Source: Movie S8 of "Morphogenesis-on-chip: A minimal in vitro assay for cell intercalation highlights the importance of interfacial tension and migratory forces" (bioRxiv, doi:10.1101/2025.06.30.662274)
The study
The authors confine four cells on a small adhesive micropattern, film them live, and measure cell shape and forces to study how cells exchange neighbours.

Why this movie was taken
It belongs to the traction force part, in one MDCK epithelial quadruplet ("Tissue 18") on a fibronectin cross on a 20 kPa polyacrylamide gel. No treatment is stated. Top left: segmentation, rotated, one grey shade per cell, with the central junction drawn as a line between two dots. Bottom left: traction force magnitude on the substrate (dark to bright yellow, Pa), with force centres marked Left, Right, Top and Bottom; the horizontal line is the distance for the two non-contacting cells, the vertical line for the two cells sharing the junction. Right: normalised force distance against junction length (µm), non-contacting cells above, contacting cells below; point colour is time, red is the current frame, and the regression line uses all frames. 186 frames, about 5 min apart, 0 to 15.42 h. Axes of the force map are in pixels.

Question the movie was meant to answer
Is there any relation between where the cells pull on the substrate and the length of the central junction over time?

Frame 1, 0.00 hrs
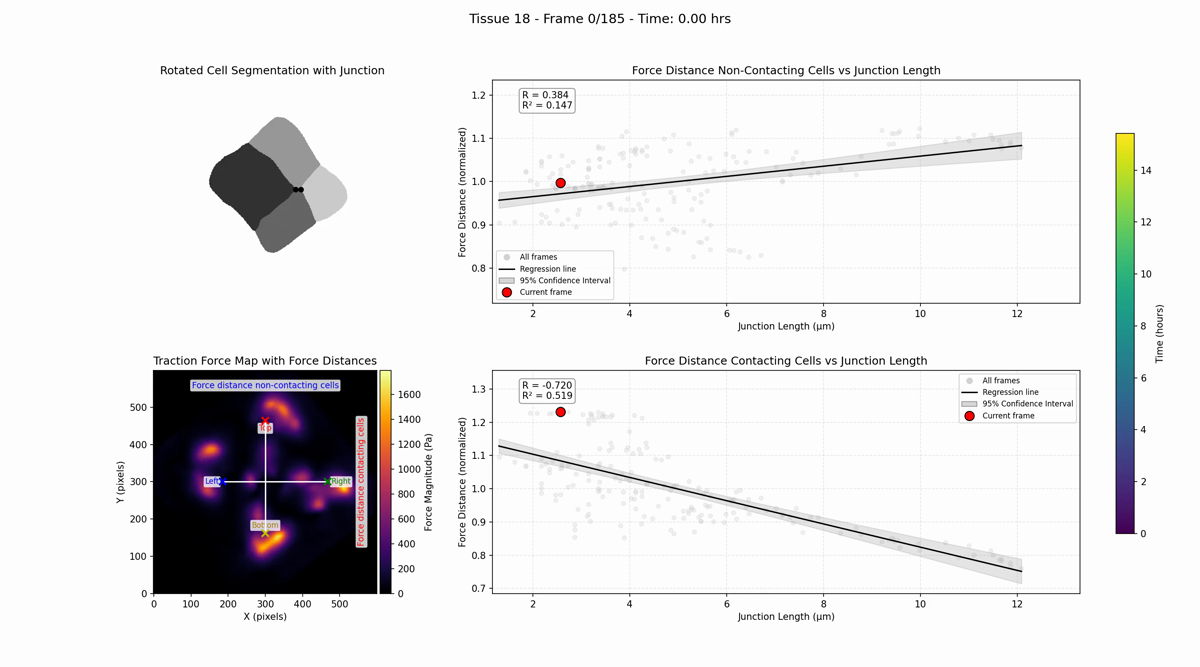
Four MDCK cells form a minimal epithelium on a fibronectin cross, where each cell grips the gel through integrin adhesions and its neighbours through cadherin junctions. In epithelia generally, actomyosin pulls on both sets of attachments, so substrate traction and junction tension balance each other. If the central junction shrinks to a point and a new one grows at right angles, the cells have exchanged neighbours (a T1 transition). The experiment asks whether the position of each cell's pull tracks the length of that junction.

The quartet now sits close to a four-way vertex: the top and bottom cells share only about 2.6 µm of junction, which barely separates the left and right cells. The cells are unequal, the left one being largest and the right one smallest. Traction concentrates in outer patches, strongest at the far ends of the top and bottom cells and the right cell's tip, and is weak at the centre, as expected if the cells are anchored at their edges and transmit tension across their contacts. The map gives magnitude only, so inward pulling is inferred.

The contacting pair's force centres lie far apart (about 1.23), the non-contacting pair's near 1.0. A short junction thus coincides with widely spread pulling along the contacting axis, though this alone cannot show which drives which.

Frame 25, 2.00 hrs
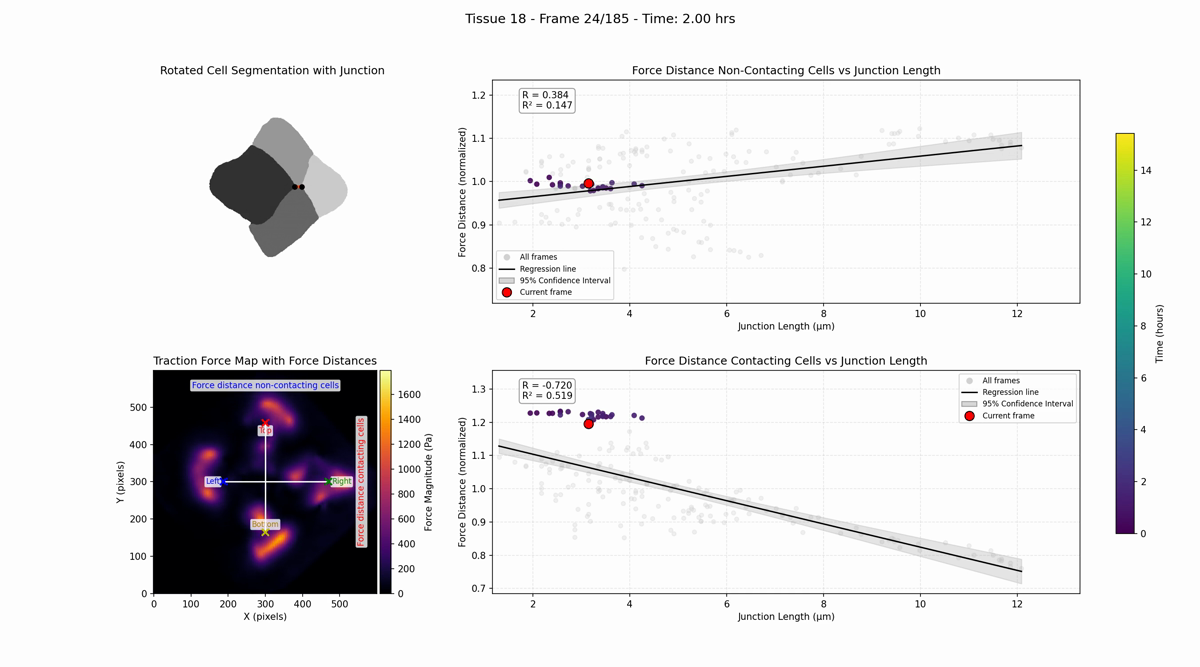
The quartet stays in the same arrangement, with the top and bottom cells still sharing the central junction and no T1 transition. That junction does not lengthen steadily: it fluctuates between about 1.9 and 4.3 µm, peaks near 1.3 h and is now about 3.2 µm. Actomyosin tension and membrane remodelling could probably produce such flicker near a four-way vertex, though segmentation error matters at this length.

The cells meanwhile redistribute their grip. The left cell's separate patches merge into a more continuous arc along its outer edge, the right cell's tip pulls hardest around 0.7 h and then eases, and the top cell's traction weakens. Adhesion turnover or shifting contractility could explain this.

Yet the contacting pair's force distance holds near 1.22, slipping only to about 1.20 at the end, and the non-contacting pair's stays near 1.0. So small junction fluctuations are not mirrored by the force centres; any coupling must emerge over larger or slower changes.

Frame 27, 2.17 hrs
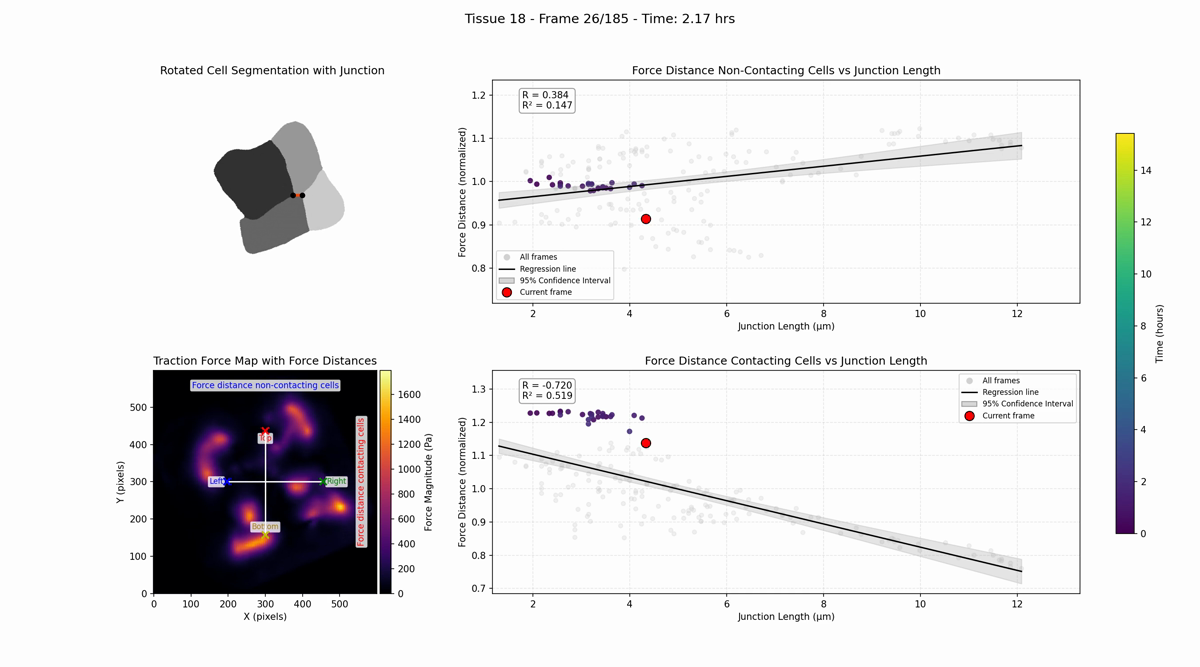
The short junction between the top and bottom cells swings to a new angle while all four cells keep their neighbours and grip. The display appears to be rotated to keep this junction level, so the quartet's apparent clockwise turn, with its traction patches, most likely means the junction has tilted roughly 15–20° the other way relative to the cells. Near a four-way vertex, small tension imbalances or membrane remodelling could do this; at about 4 µm, vertex placement error could exaggerate it.

The junction lengthens from about 3.2 to 4.3 µm, at the upper end of its earlier range. Meanwhile the contacting pair's force distance falls from 1.20 to 1.14 and the non-contacting pair's from 1.0 to 0.91. Both falling together points mainly to pulls now lying oblique to the measuring axes, rather than cells drawing their grips inward. A real change is also visible: the right cell's tip pulls harder again, probably through renewed local contractility or adhesion.

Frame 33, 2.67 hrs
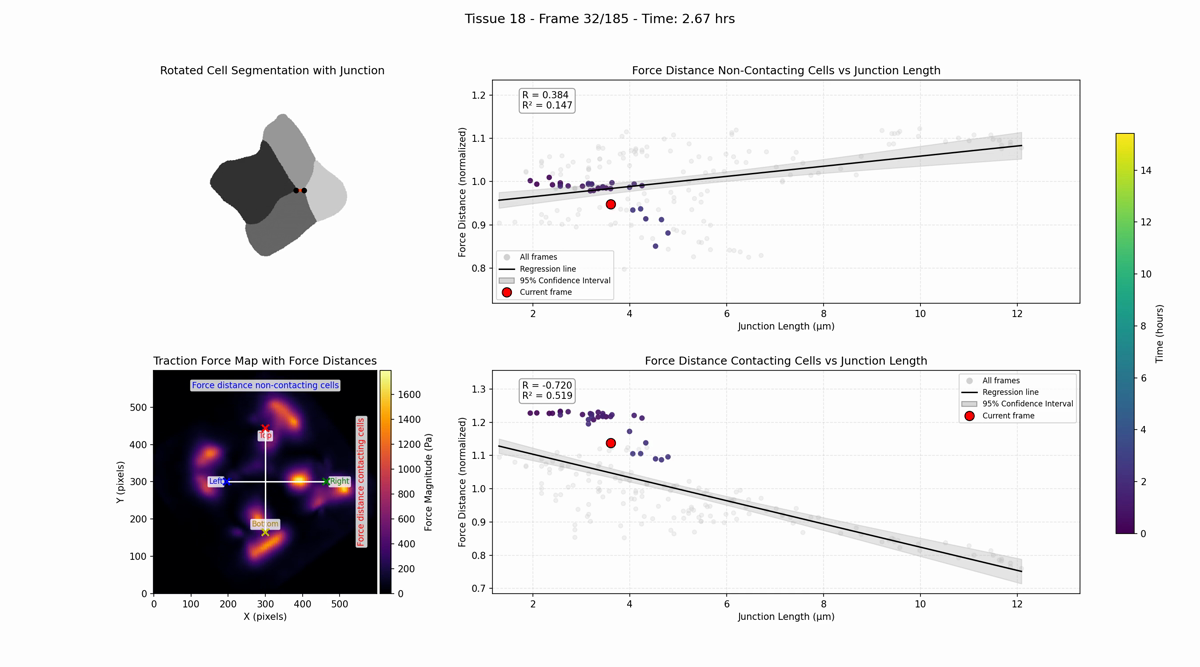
The junction's swing proves reversible: it tilts slightly further until about 2.25 h, then turns back most of the way while the top and bottom cells keep their contact. Its length peaks near 4.8 µm and shrinks to about 3.6 µm. Both force distances bottom out around the greatest tilt (about 0.85 non-contacting, 1.09 contacting) and recover to 0.95 and 1.14, which supports the view that oblique measuring axes caused much of their drop. They remain below their earlier plateau, so residual tilt or a genuine shift of grip remains.

The cells also change where they load the gel. From about 2.2 h a hotspot intensifies close to the central junction and reaches nearly 1,700 Pa by 2.67 h, so traction is no longer weak at the centre. The left cell's arc fades in the middle, leaving a slightly stronger upper patch and a weaker lower one. Contractility or adhesions near the vertex have probably strengthened. Whether this helps shorten the junction is uncertain, since the magnitude map shows neither force direction nor which cell is pulling.

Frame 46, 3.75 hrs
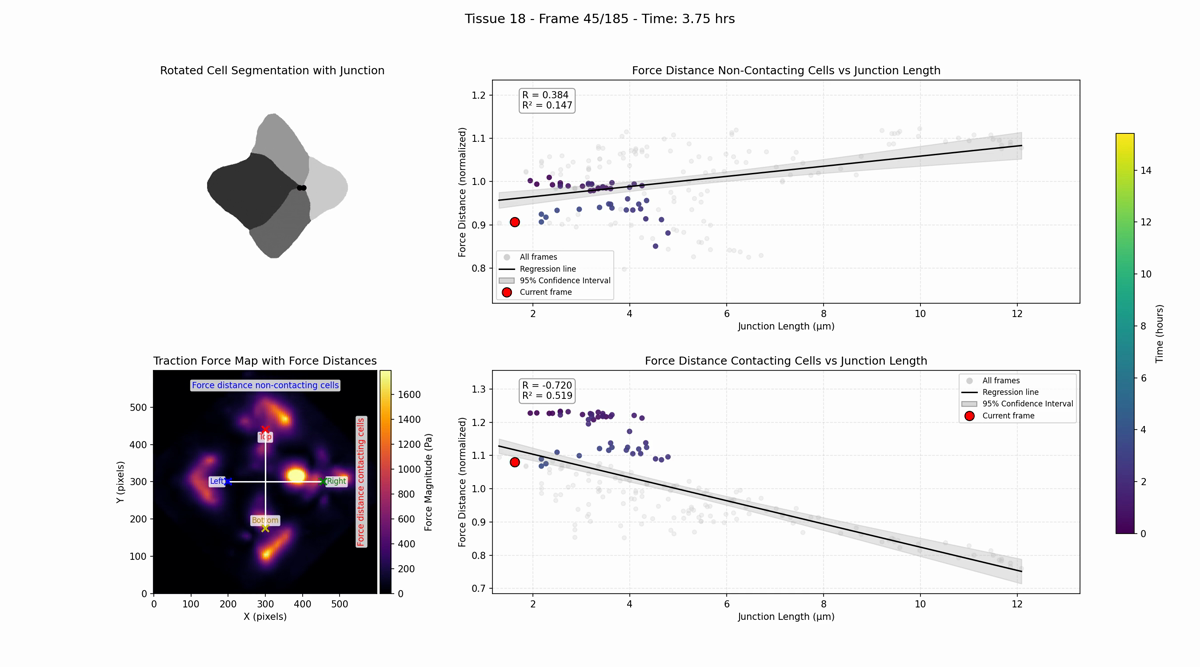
The top and bottom cells lose most of their shared junction, bringing the quartet to the brink of a four-way vertex, though no neighbour exchange is visible. After a brief rise to about 4.3 µm at 2.83 h, the junction shrinks to about 1.6 µm, its shortest yet, where segmentation error is large.

Meanwhile the hotspot beside the vertex enlarges and exceeds the map's roughly 1,800 Pa ceiling. It was already strong before the steepest shortening, so local actomyosin contraction on a reinforced adhesion could help collapse the junction, but its direction and owner remain unknown. The left cell rejoins its patches into one arc, while the right cell's tip unloads.

The quartet regains its upright orientation, yet force distances fall to about 0.91 (non-contacting) and 1.08 (contacting). That weakens my oblique-axis explanation for the lingering deficit: pulling near the vertex probably draws the force centres inward. The contacting pair thus moves against the whole-movie negative trend.

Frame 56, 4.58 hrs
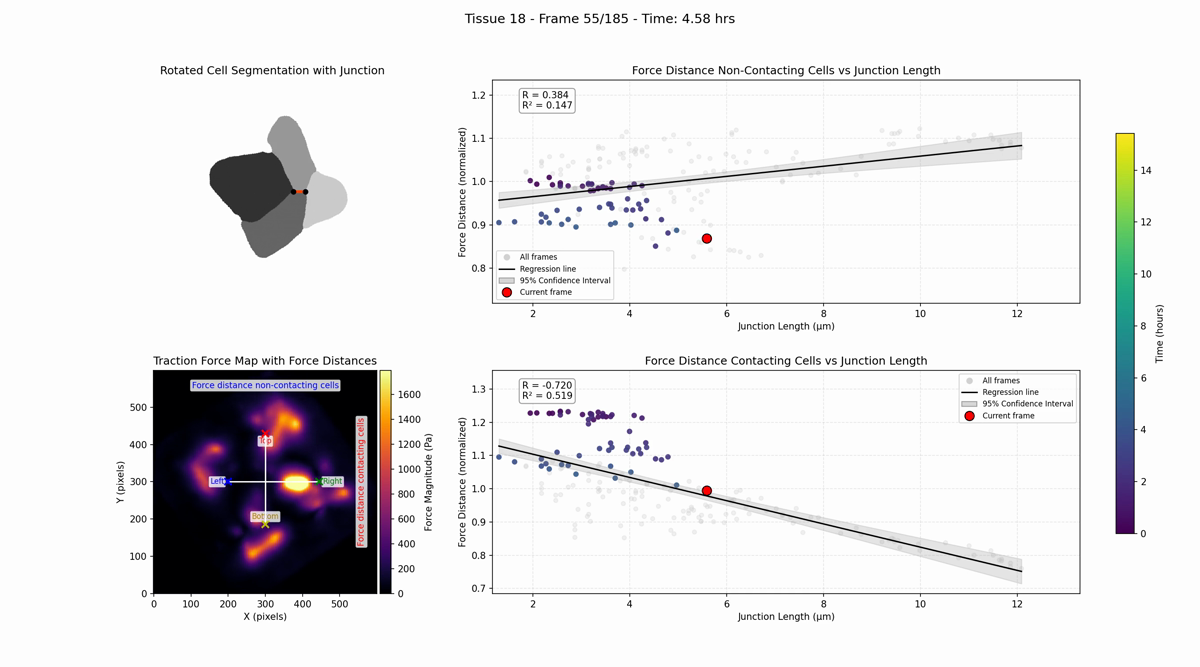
The top and bottom cells first lose slightly more contact, to about 1.3 µm at 3.83 h, then rebuild their junction, so the near-collapse ends without a neighbour exchange. Recovery is uneven: the junction flickers between about 2.3 and 4.0 µm, then reaches 5.0 µm at 4.50 h and 5.6 µm at 4.58 h, its longest so far. That last jump comes with another tilt, so vertex placement may exaggerate it.

The hotspot under the junction stays above the map's ceiling and stretches along the junction's direction. This weakens my suggestion that it collapses the junction, since it grows while the junction recovers. The cells may instead be reinforcing adhesions beneath the vertex, perhaps providing an anchor as the contact extends.

The contacting pair's force distance drifts from 1.08 to 0.99, and the decline is already visible while the quartet is upright, so tilt alone cannot explain it. Non-contacting distance holds near 0.90 before dipping to 0.87 with the tilt. The contacting pair now moves with the whole-movie negative trend, though causality remains open.

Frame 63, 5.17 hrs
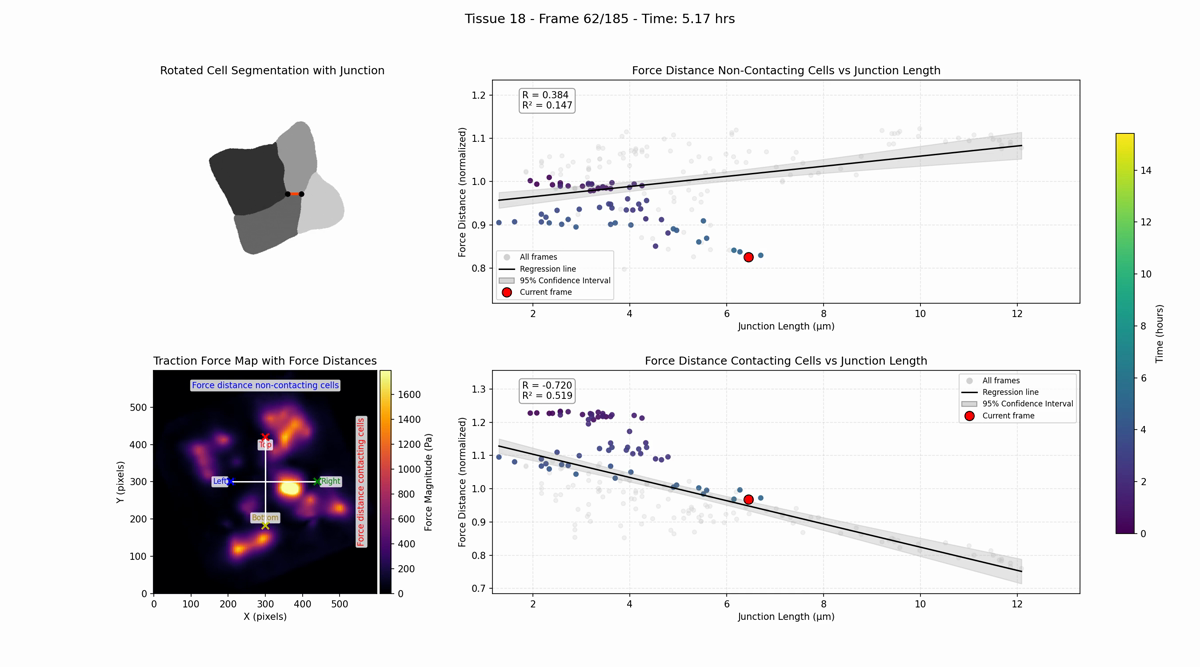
The top and bottom cells extend their shared junction further, so the quartet moves away from the four-way vertex and neighbour exchange becomes less imminent. The junction dips to about 4.9 µm at 4.75 h, then reaches about 6.7 µm at 5.00 h and holds above 6 µm. It stayed near 5.5 µm when the tilt briefly relaxed at 4.67 h, so the lengthening I attributed partly to tilt is probably largely real.

The hotspot beside the junction shrinks to a compact spot, though still above the map's ceiling. This weakens my idea that a growing anchor supports the extension. The left cell's arc fades, while the right cell loads its tip and a patch behind it, probably through adhesion turnover.

The contacting pair's force distance slips to about 0.97, along the whole-movie trend. The non-contacting distance rose to 0.91 with that relaxation, then fell to 0.83 as the tilt returned, against its own trend, so junction orientation probably confounds it more.

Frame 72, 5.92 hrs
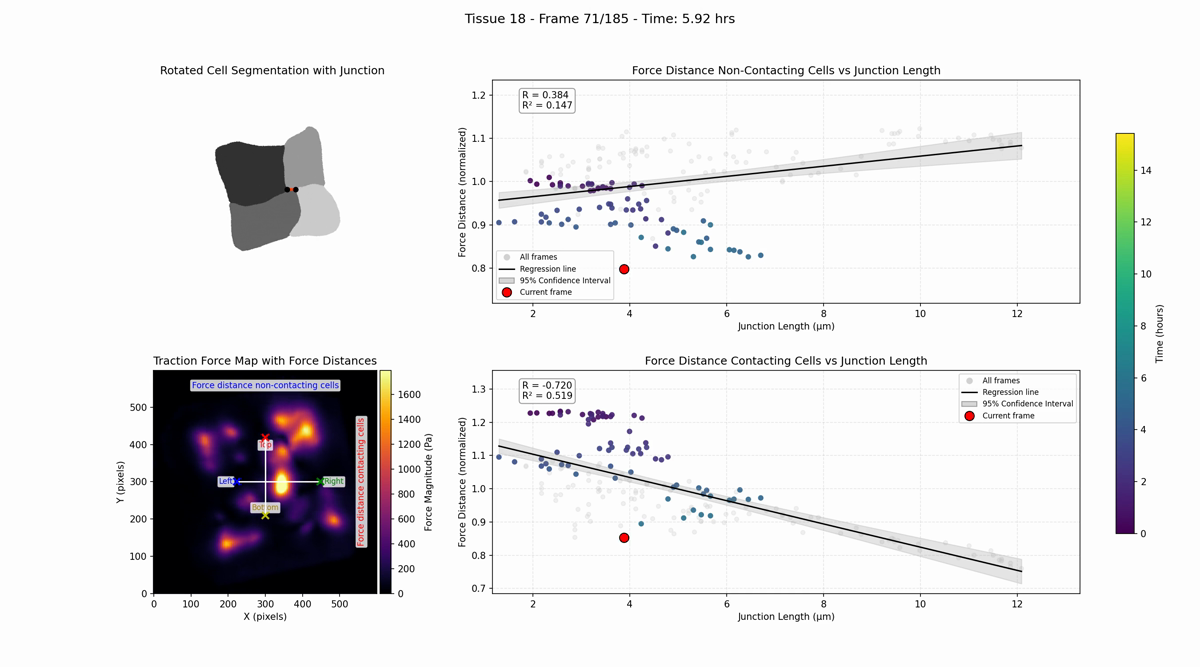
The top and bottom cells lose much of the contact they had gained, so the extension was temporary and my claim that neighbour exchange was becoming less imminent was premature. Their junction shortens unevenly from about 6.5 to 3.9 µm, rebounding to 5.6 µm at 5.67 h, and no exchange is visible.

The cells meanwhile redistribute the load beside the vertex without clearly increasing it: the hotspot's brightest core shrinks as it elongates across the junction, toward the top cell, whose outer grip strengthens. The bottom cell broadens against a shrinking left cell, yet its outer patch fades. The bottom force centre accordingly moves inward and the top one barely shifts. Actomyosin may be tightening between the vertex and the top cell's outer adhesions, but the map cannot show this.

The contacting distance falls to 0.89 by 5.83 h, then 0.85, against the whole-movie trend. Traction redistribution can therefore outpace junction length. The non-contacting distance rebounds to about 0.90, then drops to 0.80 as the junction tilts sharply again, so orientation probably contributes to that last drop.

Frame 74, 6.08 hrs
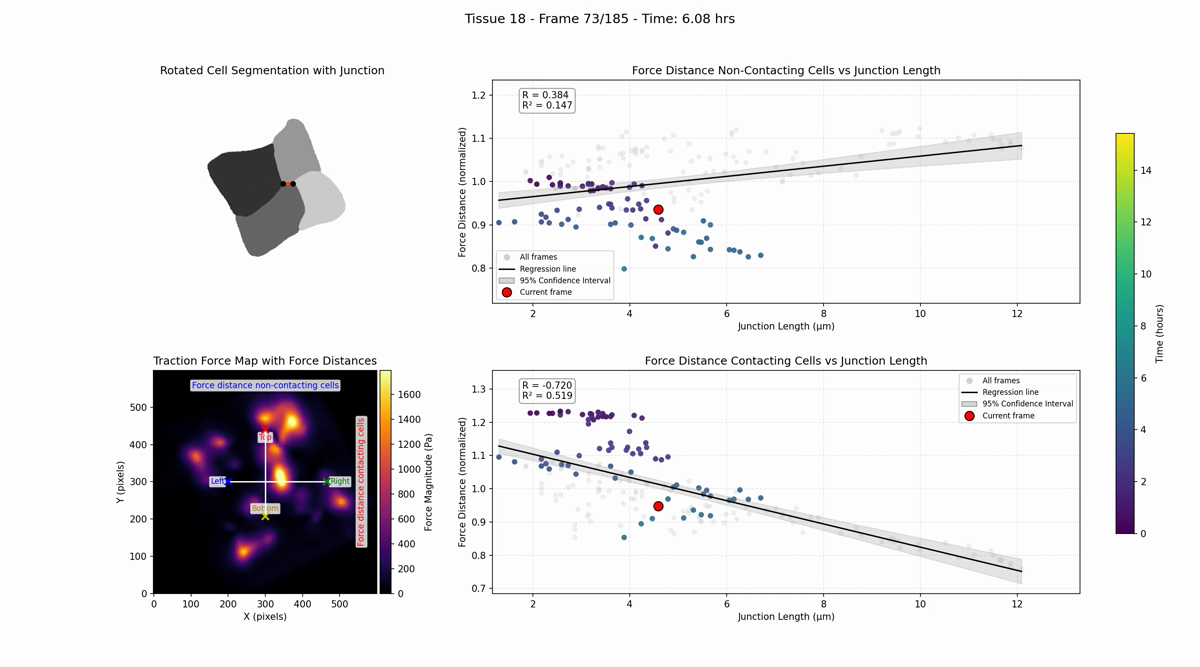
The junction between the top and bottom cells swings back by roughly 15° relative to the cells, so the quartet partly recovers its upright arrangement within ten minutes. All neighbours are kept. The junction lengthens from about 3.9 to 4.5 µm, then barely changes, a shift small enough for vertex placement to contribute. Shifting tension around the short contact could probably swing it this fast without the cells relocating.

The cells hardly change their grip: the outer patches and the hotspot beside the vertex turn together with the quartet and keep similar strengths. Yet force distances climb from 0.80 to 0.94 (non-contacting) and from 0.85 to 0.95 (contacting). Such a joint rise with an almost unchanged traction pattern strongly supports the oblique-axis effect. I therefore over-read the contacting pair's 0.85 as traction redistribution outpacing junction length; part of that dip was orientation. Its value remains well below the early plateau near 1.22, consistent with a slower, real inward shift of pulling.

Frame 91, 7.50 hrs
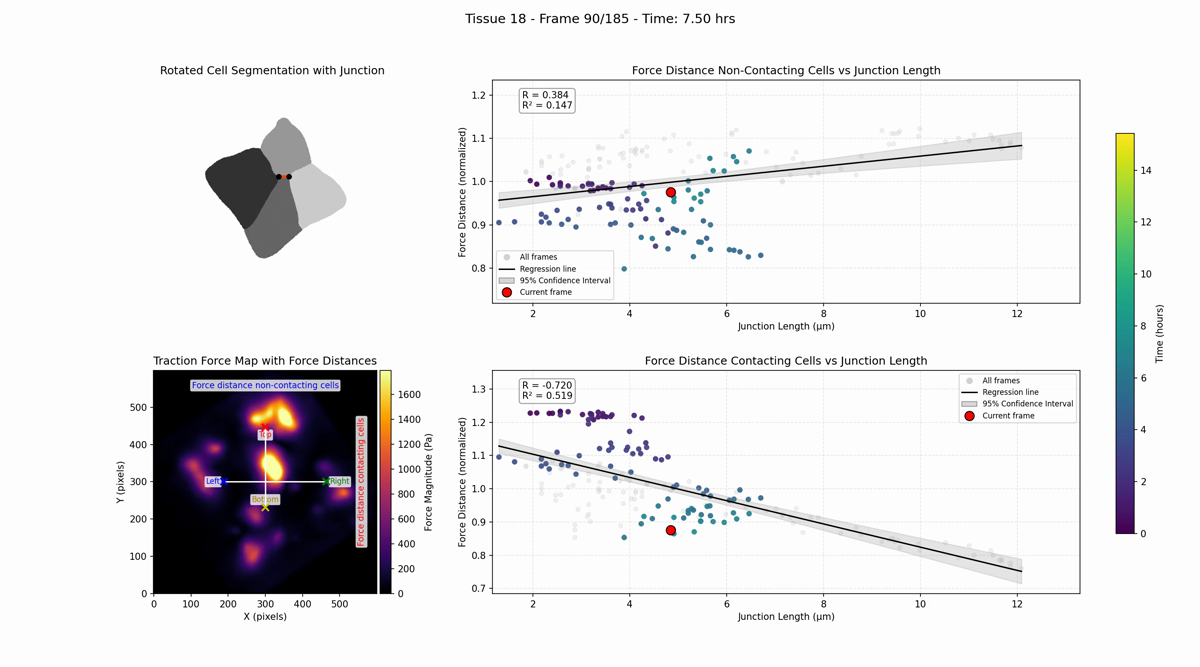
The cells on either side of the bottom cell advance along it, while the quartet keeps its neighbours. The left cell's footprint shrinks by about a sixth until 6.75 h, then re-expands toward the bottom cell's outer end, and the right cell spreads by about a fifth, leaving the bottom cell a wedge tapering to the vertex. The junction lengthens from about 4.6 to nearly 6.5 µm at 6.67 h, shrinks to 4.3 µm by 7.25 h, then recovers to about 4.9 µm.

The central hotspot stretches toward the top cell, then condenses into a larger, above-ceiling patch as the vertex shifts the same way. The top cell's outer grip strengthens and the bottom cell's outer patch fades, perhaps because tension concentrates between the vertex and the top cell.

The non-contacting distance rises to about 1.07 and returns to 0.98, following junction length this time. The contacting distance instead slips from 0.95 to about 0.90 and is still 0.92 at the short junction of 7.25 h, so it hardly answers the shortening. It then drops to 0.87 in one step as the junction rebounds, with little tilt. That step has the sign of the whole-movie trend, and probably reflects more of the hotspot falling within the bottom cell.

